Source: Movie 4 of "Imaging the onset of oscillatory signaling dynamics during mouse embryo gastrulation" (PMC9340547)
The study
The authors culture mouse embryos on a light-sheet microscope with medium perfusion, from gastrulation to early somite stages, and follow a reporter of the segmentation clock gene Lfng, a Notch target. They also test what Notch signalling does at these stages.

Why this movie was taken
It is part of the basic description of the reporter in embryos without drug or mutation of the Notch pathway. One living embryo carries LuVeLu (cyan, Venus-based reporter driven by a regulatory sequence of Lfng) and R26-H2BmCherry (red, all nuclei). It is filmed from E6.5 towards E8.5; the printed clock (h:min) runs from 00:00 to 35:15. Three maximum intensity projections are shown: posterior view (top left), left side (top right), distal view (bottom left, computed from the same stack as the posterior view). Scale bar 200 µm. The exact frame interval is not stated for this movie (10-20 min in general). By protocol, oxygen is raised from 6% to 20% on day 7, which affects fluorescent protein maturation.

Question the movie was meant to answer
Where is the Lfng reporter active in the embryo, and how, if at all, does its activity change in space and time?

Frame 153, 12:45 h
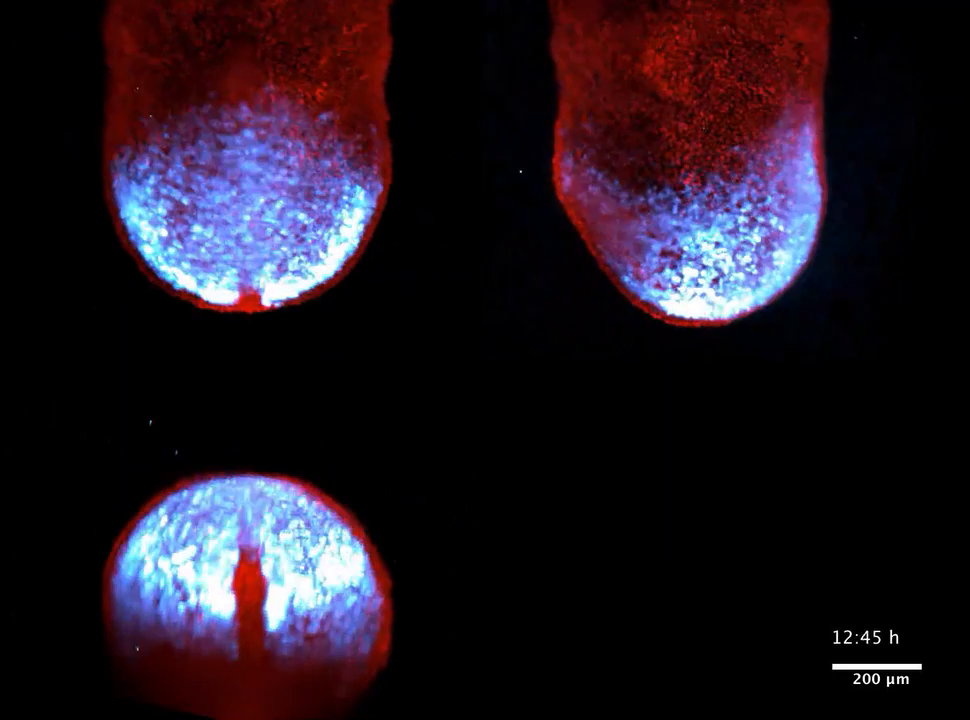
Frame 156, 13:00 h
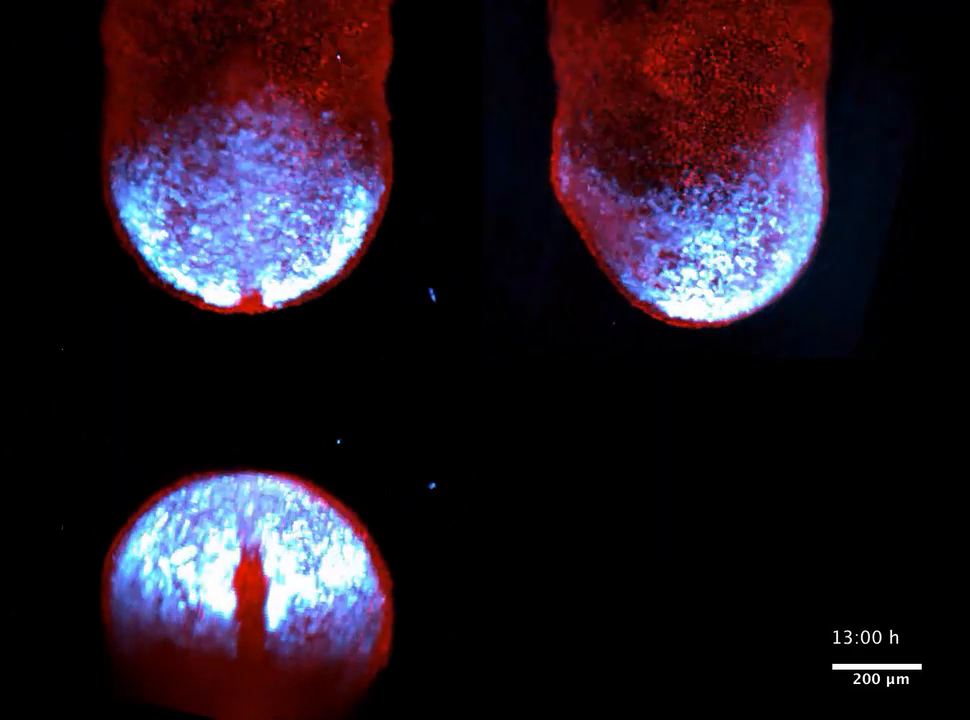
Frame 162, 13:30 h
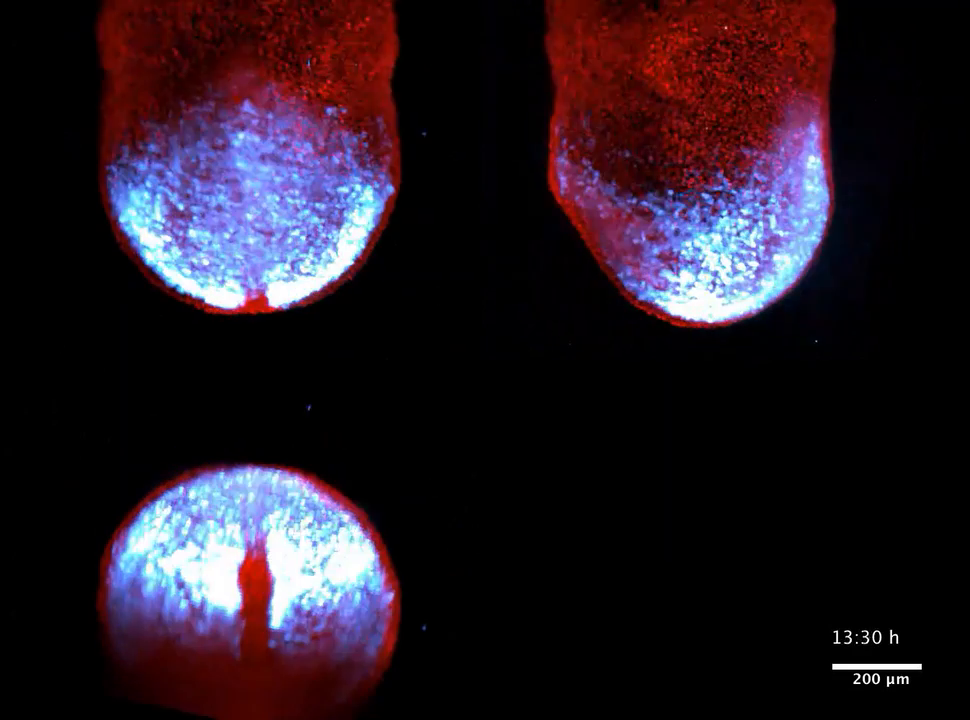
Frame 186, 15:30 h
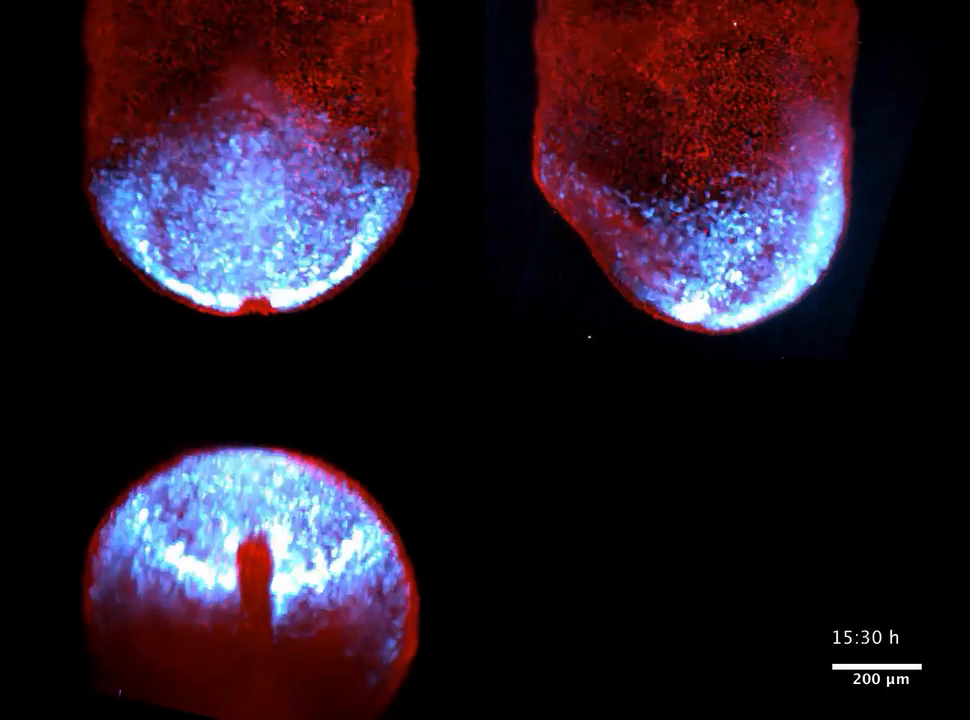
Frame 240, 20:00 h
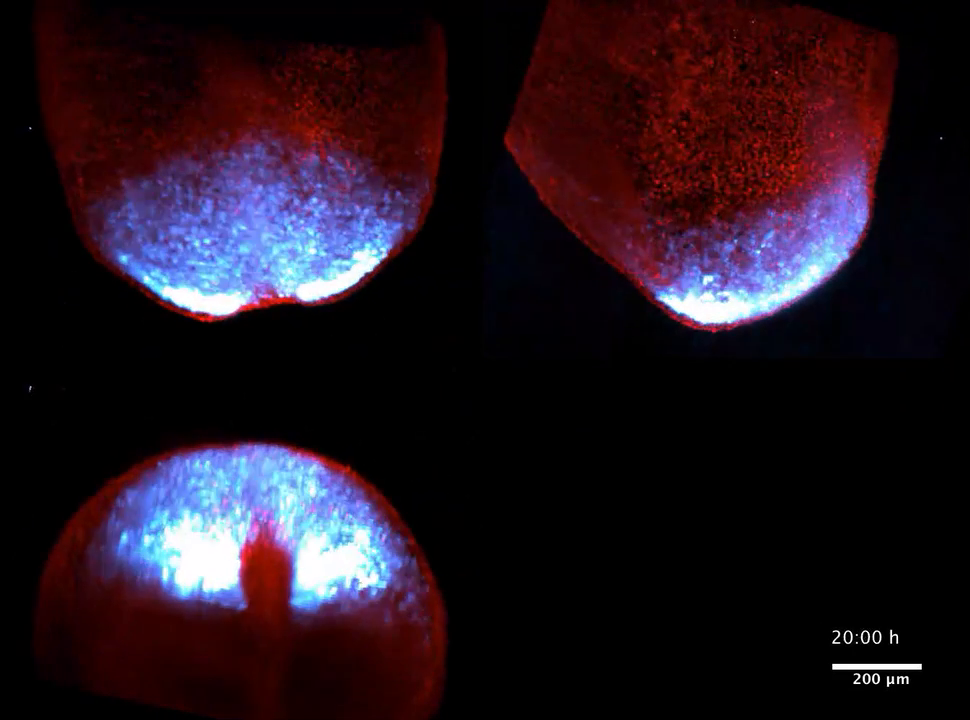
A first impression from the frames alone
The first travelling wave seems to start as a midline column over the streak, before any somite is visible. Seen: between 13:30 and 15:00 a column rises at the posterior midline while the tissue on both sides of it dims and the older signal narrows to an arc on each side of the axial strip. By 15:30 to 16:00 the dim tissue has refilled. The opposed changes sit in one stack with level H2B-mCherry. Known: posterior-to-anterior waves are described for later presomitic mesoderm. Inference: cells in or just leaving the streak may already set the phase of the mesoderm at this stage, so the clock could start at or before ingression. The tissue layer is not resolved.

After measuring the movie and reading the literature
Midline clock signal leads, but probably not first
In this one mouse embryo a column of segmentation-clock reporter brightens over the midline about an hour before the far flanks, but it follows a jump in overall brightness, is probably not the first clock cycle, and matches the wave origin that the paper already plots.

As mouse mesoderm leaves the primitive streak it begins to cycle in Lfng, and these cycles later travel as waves that pace the somites. The first reader saw a reporter column rise over the posterior midline while the flanks dimmed, and proposed that the first wave starts in or beside the streak.

What could not be tested comes first. The movie is a projection, so it cannot assign the column to streak or mesoderm, and nothing here tests cause.

The column is real in this one embryo. At one mid-height level the midline rises from 135 to 213 between 13:30 and 15:00 while the flanks fall from 133 to 95 and 108 to 85, and lower rows refill by 16:00. More proximally the flanks barely change. The midline peak precedes the far-flank peak in 11 of 11 comparisons, though these rows and sides come from one embryo. In the next wave it leads the near flank in 9 of 10. Along a curved path, however, the centre leads the two-thirds point in 4 of 4 later waves but the one-third point in 0 of 4. The early zone is therefore broader than a midline strip. Movie 5 agrees in 10 of 14 comparisons, and its distal view in only 2 of 5; the knock-in movie does not agree.

Whether it is the first wave is doubtful. All reporter tissue brightens between 12:00 and 12:45. The Methods cite this movie for the boost that oxygen gives, but the time of that change is not given. The paper's 12 timed embryos show wave 1 about 225-312 minutes after the pulse; this column comes about eight hours after it. A weak earlier peak at 10.0-10.25 h appears in 4 of 7 midline rows and shows no midline lead (0 of 6). Yet it is missing from the most proximal rows and from the separate side stack, and the gain control fluctuates at some later peaks. The cycle number stays open; 'not first' is likely, not proven.

The paper already plots waves running from the proximal midline to both flanks before stable somites (Figs 2E-F, 4D, 5B), with near in-phase onset and a faster period at the origin. That explains a growing lead without a signal from the streak. A Hes7-/- embryo has midline-enriched reporter without regular waves, so a bright midline alone is not a clock.

The 14 h section shows reporter in the streak wedge, and chick streak-stage clock dynamics are known. Cycling inside the mouse streak remains possible, about 10%. The finding is mainly published behaviour with a brightness confound.

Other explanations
A. Streak cells set the mesoderm's phase before ingression: about 10%. For: midline lead; LuVeLu in the streak wedge at 14 h. Against: the earliest weak peak is in phase (0 of 6 leads), as is the first wave in Movie 5 (0 of 2); later the centre does not lead the tissue next to it along the arc (0 of 4); the authors find near in-phase onset, q=0.16, and a period gradient. A lead is not a cause.
B. The column really is the first wave: about 20%. For: no 10 h peak in the most proximal rows or in the side stack. Against: Fig. S4 timing.
C. Brightness step alone: about 5%, though it contributes to the early rise. Against: midline rises while flanks fall from 13:30 to 14:30.
D. Lasting shift of reporter towards the midline: contributes. For: the midline/flank ratio stays at 1.6-1.9 in one band and a Hes7-/- embryo shows midline enrichment without waves. Against as sole cause: repeated peaks.
E. Cell drift: unlikely by the authors' speeds (0.1-0.3 against 3-10 um/min); not measured here.

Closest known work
Nearest: PMC9340547 (opened), the source; same embryo, same reporter, same proximal midline origin, waves before stable somites. Left over here: the row-by-row lead of one wave in one embryo and its overlap with a brightness step, which is detail, not a new finding.
PMC11025740 (opened): chick hairy1/hairy2 vary along the primitive streak before somites; it reports that Jouve 2002 proposed five waves (hairy2, lfng) before the first somites. Differs: species, mostly fixed tissue.
PMC4033425 (opened): review, clock genes including lfng dynamic in PSM precursors from gastrulation. Jouve 2002 itself was not opened.

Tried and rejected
Blue channel as readout (saturates). A single flank band at y 170-210, which understated dimming as 11-15%; replaced by seven rows. Frame-mean normalised kymographs: dominated by domain shape. The 13 h peak as a cycle: coincides with the step. The side-view stack as confirmation of the 10 h peak: came out negative. Movie 6 as a repeat: negative. Movie 10 ratio: embryo off-centre. Searches for streak-only oscillation in mouse found nothing beyond the source.

